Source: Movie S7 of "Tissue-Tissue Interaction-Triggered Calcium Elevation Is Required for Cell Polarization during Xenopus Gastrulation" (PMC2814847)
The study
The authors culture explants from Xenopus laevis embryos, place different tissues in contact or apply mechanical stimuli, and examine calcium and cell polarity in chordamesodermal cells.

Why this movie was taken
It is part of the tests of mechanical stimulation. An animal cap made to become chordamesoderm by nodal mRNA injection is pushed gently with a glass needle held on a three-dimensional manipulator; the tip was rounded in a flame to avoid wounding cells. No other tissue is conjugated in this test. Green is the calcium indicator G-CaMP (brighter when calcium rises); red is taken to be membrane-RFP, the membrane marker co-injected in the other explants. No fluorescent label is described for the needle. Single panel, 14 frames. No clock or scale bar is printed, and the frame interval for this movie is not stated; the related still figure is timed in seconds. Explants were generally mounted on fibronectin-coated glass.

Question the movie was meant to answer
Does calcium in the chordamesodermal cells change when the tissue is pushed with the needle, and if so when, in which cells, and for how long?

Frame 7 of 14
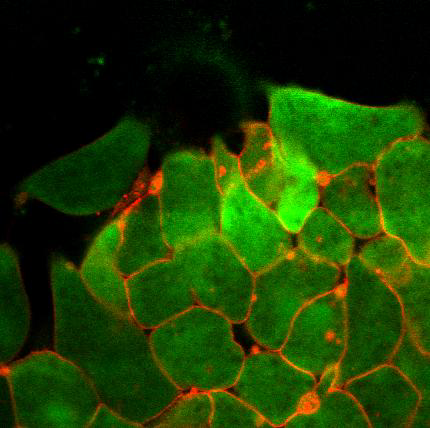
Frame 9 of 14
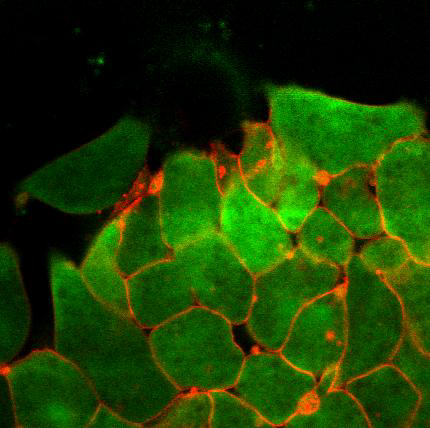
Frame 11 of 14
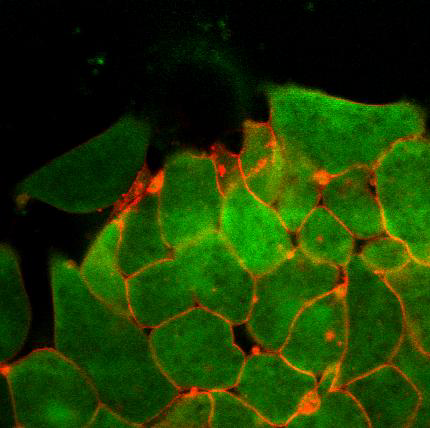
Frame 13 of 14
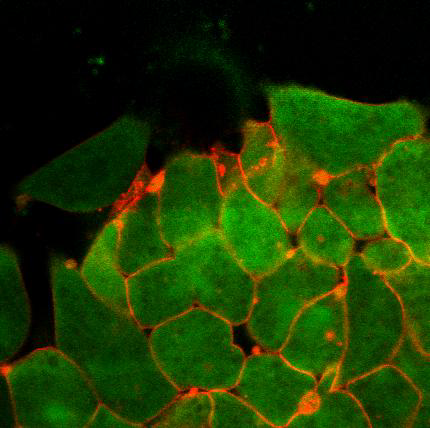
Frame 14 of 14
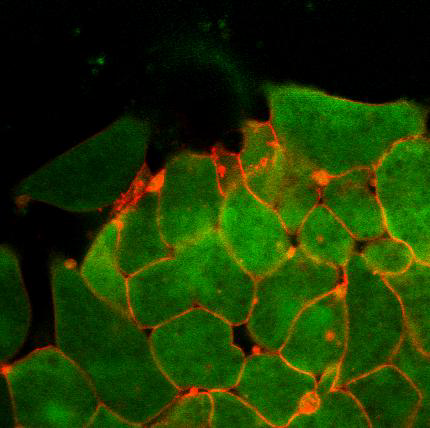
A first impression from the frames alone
The first responder falls below its resting G-CaMP level and stays there after its transient. Seen: this cell flares in frames 3-6, is near rest in frame 7, is clearly dimmer than before the push by frames 8-9 and stays dim to frame 14. Its membrane-RFP outline and vesicle remain bright, and the other responders fall toward rest without obviously undershooting. Established: clearing calcium returns an indicator to baseline, while a torn membrane admits calcium and can lose soluble protein. Inference: the rounded needle may have torn this cell, making it a wounded source and its neighbours the true mechanical or paracrine responders. Other explanations are cytoplasm squeezed out of the plane, shading by the needle, or calcium falling below rest.

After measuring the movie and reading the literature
Needle-pushed cell dims below rest after calcium flash
One frog cell, the first to flash when a blunt needle pushed the tissue, lost a third to a half of its resting calcium-sensor glow within seconds while its membrane label stayed bright, which fits a torn cell but was seen once and was not tested.

A chordamesodermal explant was pushed with a rounded glass needle. A small cell at the free margin flared first, from its needle-facing end, and neighbours followed. The first reader noticed that it then became darker than before the push. That is correct, for this one cell: 93-96 at rest, about 235 at peak, still above rest in frame 7, about 60 in frame 9 and 50 in frame 14. It is 1 of 6 responders measured in this movie and 1 of 9 flash events counting the preceding push.

Compression alone can dim a cell, so two internal controls matter. In frame 3 the lower half of the cell was under load but had not flashed and read 87-94; the same pixels ended at 0.64 of that (0.59-0.69), although the tissue hardly moved in between. And Movie S6 proves to be the preceding push on the same explant, its last frame being identical to the first frame here. There the same cell was pressed without flashing, dimmed from about 90 to 69-81, and recovered on release. Red signal in the same pixels did not fall and distant cells did not bleach. The green tip vanished between frames 8 and 9, leaving a crumpled edge.

The deciding tests are missing: no dye entry, soluble reference, z-stack or needle release, and no green plume was found. The best reading, inferred, is that the needle breached the cell and soluble indicator escaped (55-60%). The main rival is cytoplasm driven out of the plane within an intact membrane (about 30%). Two other responders were 4-10% below rest at the end, still falling, though not below their own loaded level.

The claim that a torn cell is the source of the wave is weaker. In S6, with no visible loss, three cells responded, and the same three responded similarly in S7. A breach could at most explain the added cells below and to the right, and a second focus lit in frame 4 beside a cell that never flashed.

The paper says the tip was rounded to avoid wounding and describes only a transient; its Fig 4B shows the dark cell at 24 seconds without remark. The kind of event is known: 45-60% of micropipette-stimulated osteoblasts settled below baseline, read as membrane injury, and wounding Xenopus gastrulae triggers calcium waves. What remains is a single-cell caution about one movie.

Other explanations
1. Cytoplasm squeezed out of the plane, or bleb extruded, membrane intact: about 30%. For: tip vanishes; S6 shows reversible dimming by compression (90 to 69); no plume. Against: in S7 the loaded, unflashed cell still read 87-94 and the fall followed the flash without further needle or tissue movement. A contraction after the flash could still do it. Not tested: no z-stack.
2. Calcium below rest or indicator kinetics: about 8%. For: a dip after Xenopus wounding is on record, before the rise (PMC10918254); two other responders are 4-10% below rest and still falling at f14. Against: none of the 8 other flash events falls below its loaded level in the cell ROIs.
3. Needle shading, focus or bleaching: about 3%. Against: red unchanged in the same pixels, adjoining left cell not dimmed, distant cells steady.
4. Segmentation or overlap by the lower neighbour: under 3%; it adds light and would hide the effect.

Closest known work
Nearest, PMC6205812 (opened): micropipette stimulation of single osteoblasts. Fura2 signal returned to baseline in about 40%, was partly reduced in 30-40% and lost in 15-20%, read as membrane injury; injury correlated with the calcium response and the share of responding neighbours. Same: glass contact, flash, signal settling below baseline, neighbours responding. Differs: mouse cells, small dye rather than protein, dye-uptake and LDH tests. Left as new: only one such cell in Xenopus chordamesoderm, in a figure presented as a gentle push.
PMC10918254 (opened): laser wounds in Xenopus gastrulae trigger multicellular GCaMP6 waves; deliberate wounds, and the passages read do not describe lasting indicator loss.
Not opened, abstracts only: PMC7895973 (calcium and membrane-hole closure), PMC3629559 (Drosophila wound flash), PMC2857883 (injured cells release nucleotides).

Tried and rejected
My earlier idea that S6 was a one-cell response and that wounding separates Fig 4B from 4A: rejected, 3 cells responded in S6. Shading, focus, drift, bleaching as cause: rejected. Vesicle red as focus test: rejected, saturated. Grid undershoot statistics in S1, S6, S8: rejected, cells move through the grid. Plume search: negative. Raw rest-to-end drop: replaced by frame 3 under load, because compression alone dims this cell. Of the ten lowest of 1,064 tissue blocks in f14/f3, eight are the target; the other two, near (240,345), I read as a gap opening. Frame interval from Fig 4B, about 2 s by eye, not established.

